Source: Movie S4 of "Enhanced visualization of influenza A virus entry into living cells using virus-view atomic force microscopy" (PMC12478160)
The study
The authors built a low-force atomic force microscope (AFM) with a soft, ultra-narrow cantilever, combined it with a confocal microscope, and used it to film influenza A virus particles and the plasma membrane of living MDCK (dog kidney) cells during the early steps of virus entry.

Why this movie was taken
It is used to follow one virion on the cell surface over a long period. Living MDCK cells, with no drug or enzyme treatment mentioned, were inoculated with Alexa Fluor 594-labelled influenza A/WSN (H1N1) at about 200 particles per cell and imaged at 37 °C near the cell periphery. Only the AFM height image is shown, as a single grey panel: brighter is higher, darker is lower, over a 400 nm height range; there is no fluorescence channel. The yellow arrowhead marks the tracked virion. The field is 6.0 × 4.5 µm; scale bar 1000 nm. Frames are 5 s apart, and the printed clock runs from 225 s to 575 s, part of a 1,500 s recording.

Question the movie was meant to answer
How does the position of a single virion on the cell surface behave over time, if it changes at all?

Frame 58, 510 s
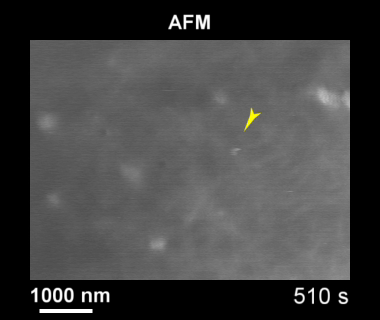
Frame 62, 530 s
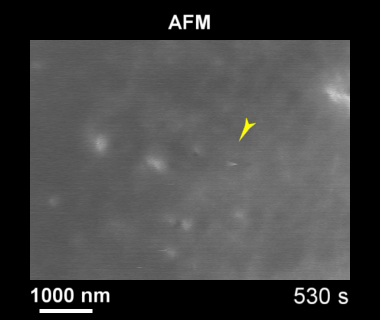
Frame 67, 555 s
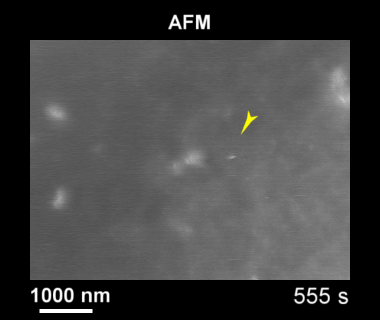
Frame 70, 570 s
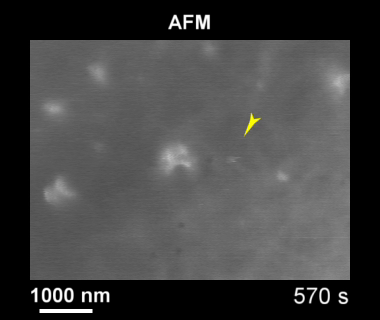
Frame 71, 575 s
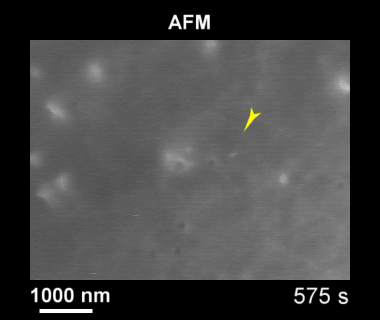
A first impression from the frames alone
One membrane spot cycles pit, swelling, pit, returning within about 50-100 nm. A pit is present from about 525 s and mounded over by 545 s. The mound is gone by 560 s, and a pit is back at nearly the same place by 565-575 s. At the start, a bump flattens to a pit (235 s) and rises again (245 s), though there the position matches only to about 0.3 µm. From the background notes' source, reopening after capping by a swelling is rare in COS-7 cells. Exact reuse would suggest a long-lived platform, such as a clathrin plaque or hot spot, that buds or fails repeatedly, or a swelling that hides a pit without closing it. The cause is inference, because neither clathrin nor scission is imaged.

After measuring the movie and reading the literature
Some capped membrane pits return nearby
On living dog kidney cells, a small pit was covered by a swelling, flattened out, and was followed by a pit about a tenth of a micrometre away, which may be the pit re-opening already described in another cell line or just a neighbouring pit, since such returns were rare and barely above chance.

What cannot be claimed comes first. This movie has no clathrin or scission signal, so the cause is untested, and the counts do not settle reuse. Of 92 capped pits in four AFM panels, 4 were followed by a new pit within 150 nm, with 1.5 expected (p=0.06); within 112 nm, 2 against 0.9 (p=0.22); within 188 nm, 6 against 2.1 (p=0.03).

What is seen is real. About 1.5 µm from the virion a pit is visible from 515-520 to 540 s, a swelling covers it at 545-555 s, the surface is indistinguishable from background at 560 s, and a pit grows again at 565-575 s. It lies 70-111 nm away depending on drift correction, within the error of re-finding a pit that never vanished (median 86 nm). The suggested earlier example is a pit beside the old bump, not a return. Near the upper left another pit is capped, seen again and capped again, but it reappears as the swelling fades, so it may only have been hidden.

In the EIPA-treated half of Movie S8 one capped pit returned after three flat frames, 47 nm away: 1 of 18 capped pits, 0.05 expected. The untreated half had 0 of 12. S7 had 1 of 29, at chance. That candidate could be checked against clathrin. A hand-placed measurement suggested two rounds, but the images show that the second peak belongs to a separate spot, already visible about 0.4 µm away while the first was at its peak. This favours neighbouring pits in the one case with a label.

The source paper uses the movie for virion diffusion. It shows swellings closing pits (SI Figs S9, S12), and I found nothing about re-opening. An earlier COS-7 AFM study reports re-opening in more than 10% of clathrin events, 13-113 nm from the closed position after 10-70 s, possibly from a hot spot. The late site fits those ranges. It differs because capped COS-7 pits tended not to re-open.

I put re-opening or re-formation at about 45% for the late site, a neighbouring pit at about 40%, and a pit hidden but never closed at about 12%. A long-lived plaque or platform is only inference; plaques are reported mainly at adherent surfaces. What may be new is small: return after capping in MDCK cells at 37 °C, at two sites with a flat stage. A labelled clathrin recording with many capped pits would decide it.

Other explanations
1) Independent neighbouring pit: about 40%. For: pooled counts near chance; S7 clathrin shows two spots. Against: 0.008-0.02 expected at this particular site and the 47 nm case in S8.
2) Swelling hid a pit that never closed: about 12% for the late site, stronger for the upper-left site, which has no flat frame. Against for the late site and S8: background-level flatness after the swelling left. An aperture below AFM resolution cannot be excluded.
3) Scan shadow: under 3%. The return pit is compact, lasts three frames and has no tall neighbour beside it at f69-70.
4) Clathrin plaque: not tested; reported at adherent, not free, surfaces in the cells studied (PMC2731173).
Re-formation, re-widening and re-fusion cannot be separated here.

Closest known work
PMC5953504 (opened, keyword passages): COS-7 AFM with EGFP-clathrin; re-opening in more than 10% of events, 13-113 nm (52 ± 31 nm, n=8), closed 10-70 s; clathrin falls then rises; re-formation at a hot spot favoured. Same: pit closes and a pit reappears at that distance and delay. Differs: COS-7, below 37 °C, and capped pits tended not to re-open. What would be left as new is only re-opening after capping, in MDCK at 37 °C, on 2 sites with a flat stage, without clathrin.
PMC2731173 (opened, passages): sequential pits at hot spots, mainly on adherent surfaces, rare elsewhere.
PMC10393992 (opened, passages): asymmetric actin bulge closes pits; no re-opening passage found.
PMC12478160 (source, opened): capping in MDCK, no re-opening found.
PMC13200699 (abstract opening only): actin at apical clathrin pits seeds microvilli; different event.

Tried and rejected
Early-site return (wrong position). Uncapped returns (10 of 79 within 150 nm, 1.5 expected): enriched, but many are detection dropouts with the dark spot still there, so not used. Capped against uncapped return rate: Fisher p=0.055, confounded by dropouts. All-track enrichment in the main movie (6 of 65, p=0.005) and S7 (6 of 60, p=0.005) has the same fault.
S7 clathrin: a hand-placed disk gave two peaks (41 at f3, 39 at f10) that looked like two rounds at one site. A fixed disk gave 41 at f3 but only 8-21 at f9-10, and images show a second spot already present at f3-4 near (240,105), against (217,113) for the first. The two-round reading was withdrawn. S7 strong pits as a group do carry clathrin (mean 6.2 ± 1.0 SEM, n=135 detections, random 0.2), so the measurement works.
A check gave no output and S7 in a check did not finish; rerun in checks. Not possible: clathrin, dynamin or scission at the late site, and the rest of the 1,500 s. Not done: S1, S5, S9 scoring.

